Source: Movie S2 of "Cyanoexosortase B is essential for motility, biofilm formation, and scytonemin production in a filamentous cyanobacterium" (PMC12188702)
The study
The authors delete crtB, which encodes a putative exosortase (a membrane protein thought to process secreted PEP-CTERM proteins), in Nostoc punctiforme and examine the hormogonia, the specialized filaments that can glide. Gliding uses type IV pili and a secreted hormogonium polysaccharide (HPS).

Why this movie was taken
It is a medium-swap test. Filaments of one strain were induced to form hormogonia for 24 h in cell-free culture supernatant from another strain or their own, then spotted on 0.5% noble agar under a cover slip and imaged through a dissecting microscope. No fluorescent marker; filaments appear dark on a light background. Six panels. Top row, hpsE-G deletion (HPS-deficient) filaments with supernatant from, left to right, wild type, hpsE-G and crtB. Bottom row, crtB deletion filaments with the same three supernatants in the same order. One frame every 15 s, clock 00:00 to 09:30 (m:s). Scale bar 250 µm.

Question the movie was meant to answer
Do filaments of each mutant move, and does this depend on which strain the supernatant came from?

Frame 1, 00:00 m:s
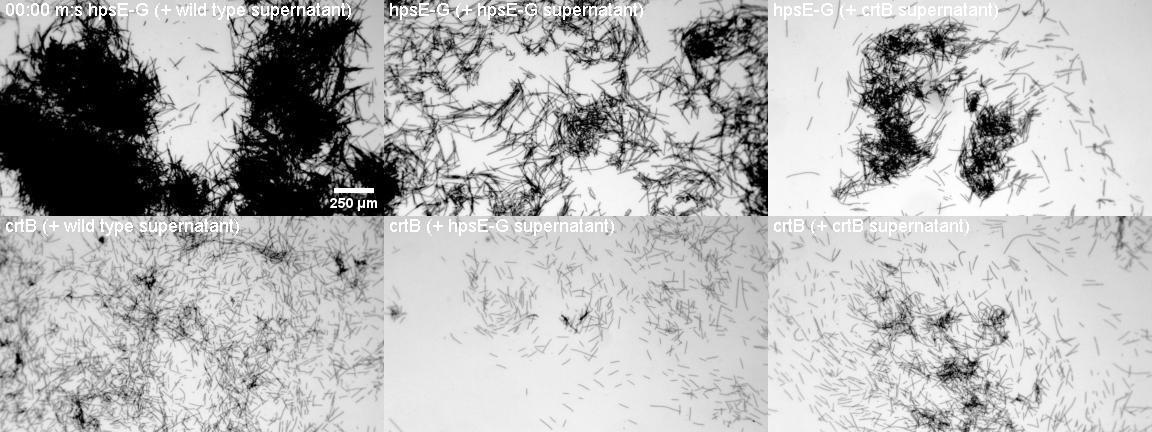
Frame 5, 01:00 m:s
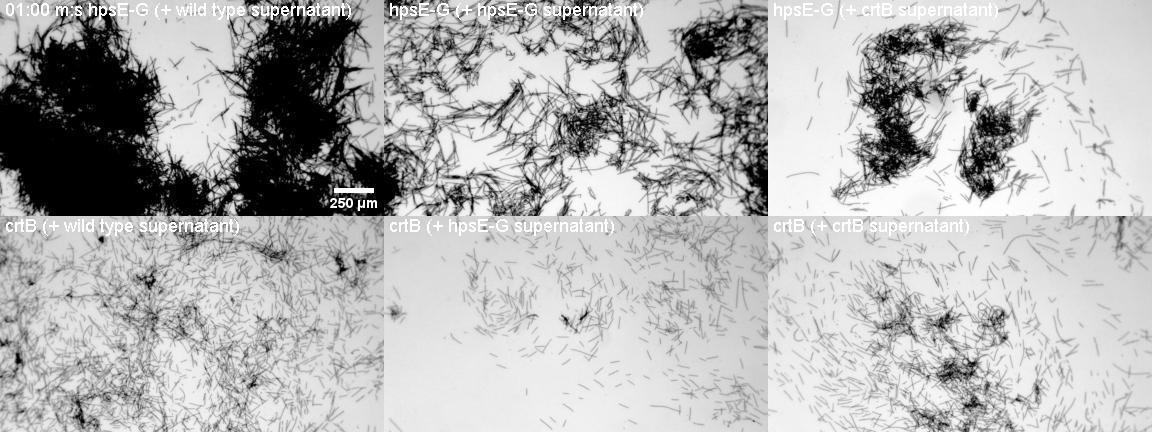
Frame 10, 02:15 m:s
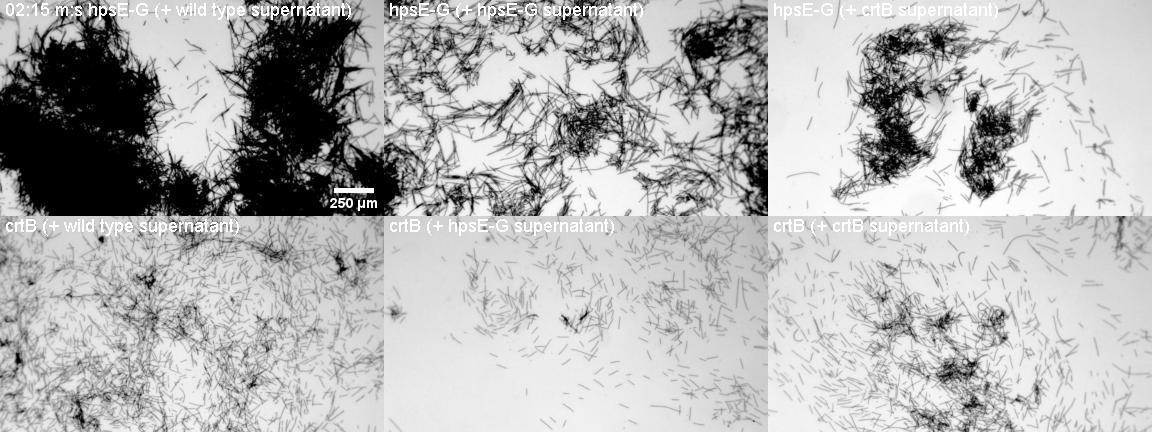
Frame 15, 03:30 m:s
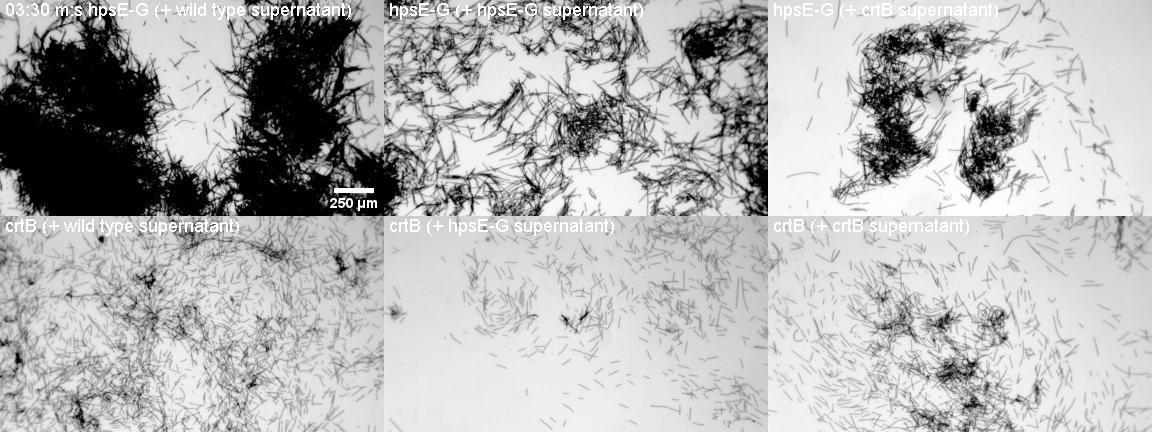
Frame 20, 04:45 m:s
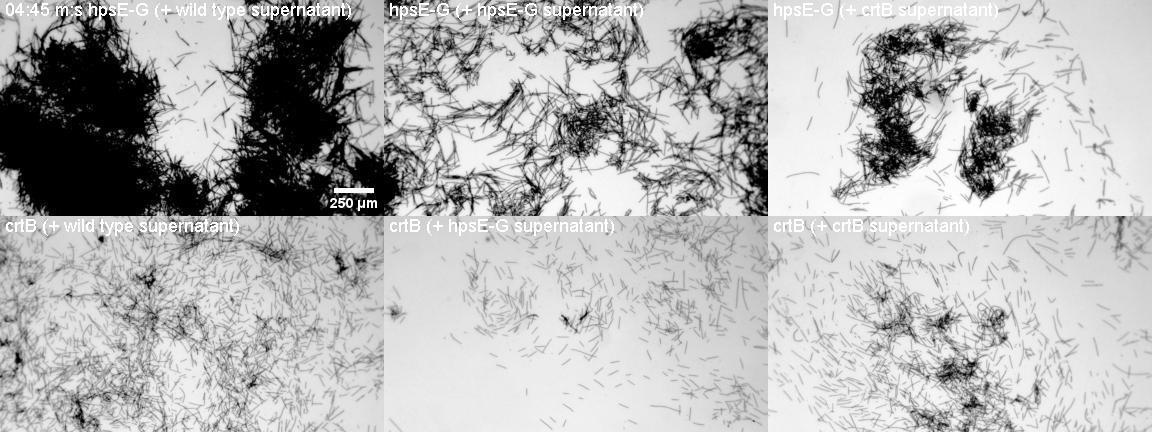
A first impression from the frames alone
Wild-type medium that mobilizes hpsE-G leaves crtB filaments without lengthwise gliding. Many crtB filaments are single and have room to move, yet none was seen to slide along its own axis over 9.5 min. The hpsE-G culture acts as a positive control for the medium. This suggests a second, cell-bound defect beyond low HPS release, for example in pilus display or activity, or in an envelope PEP-CTERM protein. That mechanism is a guess.

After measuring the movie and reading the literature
Wild-type medium does not restart crtB filaments
Culture fluid from normal cells makes slime-deficient filaments glide again but, in the one field shown, leaves crtB mutant filaments without sustained gliding, which is what the source paper already reports and explains as a likely cell-surface defect.

Hormogonia glide by pulling with type IV pili, aided by a secreted polysaccharide, HPS. The movie asks whether borrowed HPS-rich medium restarts two immobile mutants. The first reader saw that wild-type medium mobilizes hpsE-G but not crtB filaments, and proposed a second, cell-bound defect.

What cannot be tested here comes first. HPS binding, pilus retraction and dose were not measured in this movie, and each condition has one field. The cause therefore remains inferred.

The observation holds in a narrowed form. In hpsE-G with wild-type medium, filaments cross the open gap. With thresholds scaled to filament contrast, that panel has 35 changed patches, crtB with wild-type medium 5, and the other four panels none. The crtB field moves as a sheet, about 1.3 px in the middle and up to 5 px at the right edge, mostly early. Artificial slides of 6 px (37 um) were recovered for 23 of 24 isolated filaments, slides of 2 px for none. Sustained gliding above roughly 4 um/min is thus excluded for separate filaments; slow creep and clumps are not. Against a flat 'none': one filament leaves a tangle, bends and swings through the movie. One case does not tell pulling from elastic release or flow. Movie S1 shows crtB immobility without a swap: 49 of 49 tracked filaments stayed, against 2 of 31 in wild type.

The interpretation is half right. A cell-bound defect is the paper's own conclusion. But the assumed first defect, low HPS release, is wrong: soluble HPS is near wild type and the cell-associated part falls to about a fifth. Failed pilus display is disfavoured, because PilA is made and reaches the surface; failed retraction stays open. The favoured account, that crtB filaments cannot hold HPS because PEP-CTERM proteins are missing or mis-sorted, is an inference, weakened by partial complementation and possible polar effects.

The paper states the result, plots it from this movie in Fig 3C and builds its Fig 6 model on it. One caution: the Fig 3C legend reads separated colours as motility, yet the fringes in two crtB panels are mostly drift.

Related work fits: mutants with surface PilA but low HPS are helped by added HPS, and a PEP-CTERM protein shifts polysaccharide from soluble to bound in a floc former. The finding is real, ordinary relative to its source, and already in print.

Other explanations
1. Pili displayed but not retracting (about 15%). For: surface PilA shows export only; retraction not tested. Against: surface PilA is retained, unlike the ebsA and pilB mutants that lose it; this argues against failed display, not failed retraction.
2. Weak supernatant dose or local condition on the crtB spot (about 8%). For: one field per condition, very different densities, and no statement seen that one batch served both strains. Against: same written procedure; 'all assays' said to be in triplicate in the motility section.
3. Movement missed because of drift or resolution (about 4%). Against: 6 px slides recovered in 23/24. For: 2-3 px slides mostly missed.
4. Low HPS release as the first defect, as the first reader assumed (<3%). Against: soluble HPS comparable to wild type, though variable (Fig 3A).
5. Polar effect on neighbouring HPS-locus genes: raised by the authors; it concerns which gene is responsible and can coexist with any of the above.

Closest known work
PMC12188702 (source; opened): same experiment, same result, same class of explanation; nothing of the finding is left as new.
PMC9239167 (opened, passages): dnaK1/dnaJ3 mutants with normal surface PilA but low HPS are helped by exogenous HPS; differs, crtB has surface PilA yet is not rescued.
PMC11407516 (opened, passages): ebsA mutant loses surface pili and HPS; differs, crtB retains surface PilA.
PMC9850573 (opened, passages): in Aquincola, overexpressing PEP-CTERM protein PepA in an rpoN1 mutant shifts polysaccharide from soluble to bound and restores flocs; similar idea, different organism, no gliding.
Source refs 10 and 12 (exogenous HPS rescues some mutants; those not rescued typically lack surface PilA) known only through the source's text; not opened.

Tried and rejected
Isolated-filament tracking: too few in Movie S2 (1-11 per panel; in crtB+WT 4 of 5 still matched at the end, 1 lost), kept only for Movie S1. First version crashed; another run returned nothing. Window matching failed its own spike-in for single filaments in the dense field (5/28 at 2 px, 3/28 at 3 px, 9/28 at 4 px, 14/28 at 6 px), so it supports only drift and bulk stasis, and its 240-window residual does not by itself exclude single gliders. Drift-warped difference replaced it; at the stricter threshold of 20 it finds 0 patches but only 13/24 slides at 6 px. The raw 176-versus-5 contrast is inflated by contrast and density; scaled, 35 versus 5. No duplicated frames by threshold. Right-edge motion in crtB+WT: shared, mostly early drift, rejected as gliding, though a few edge filaments also rotate.

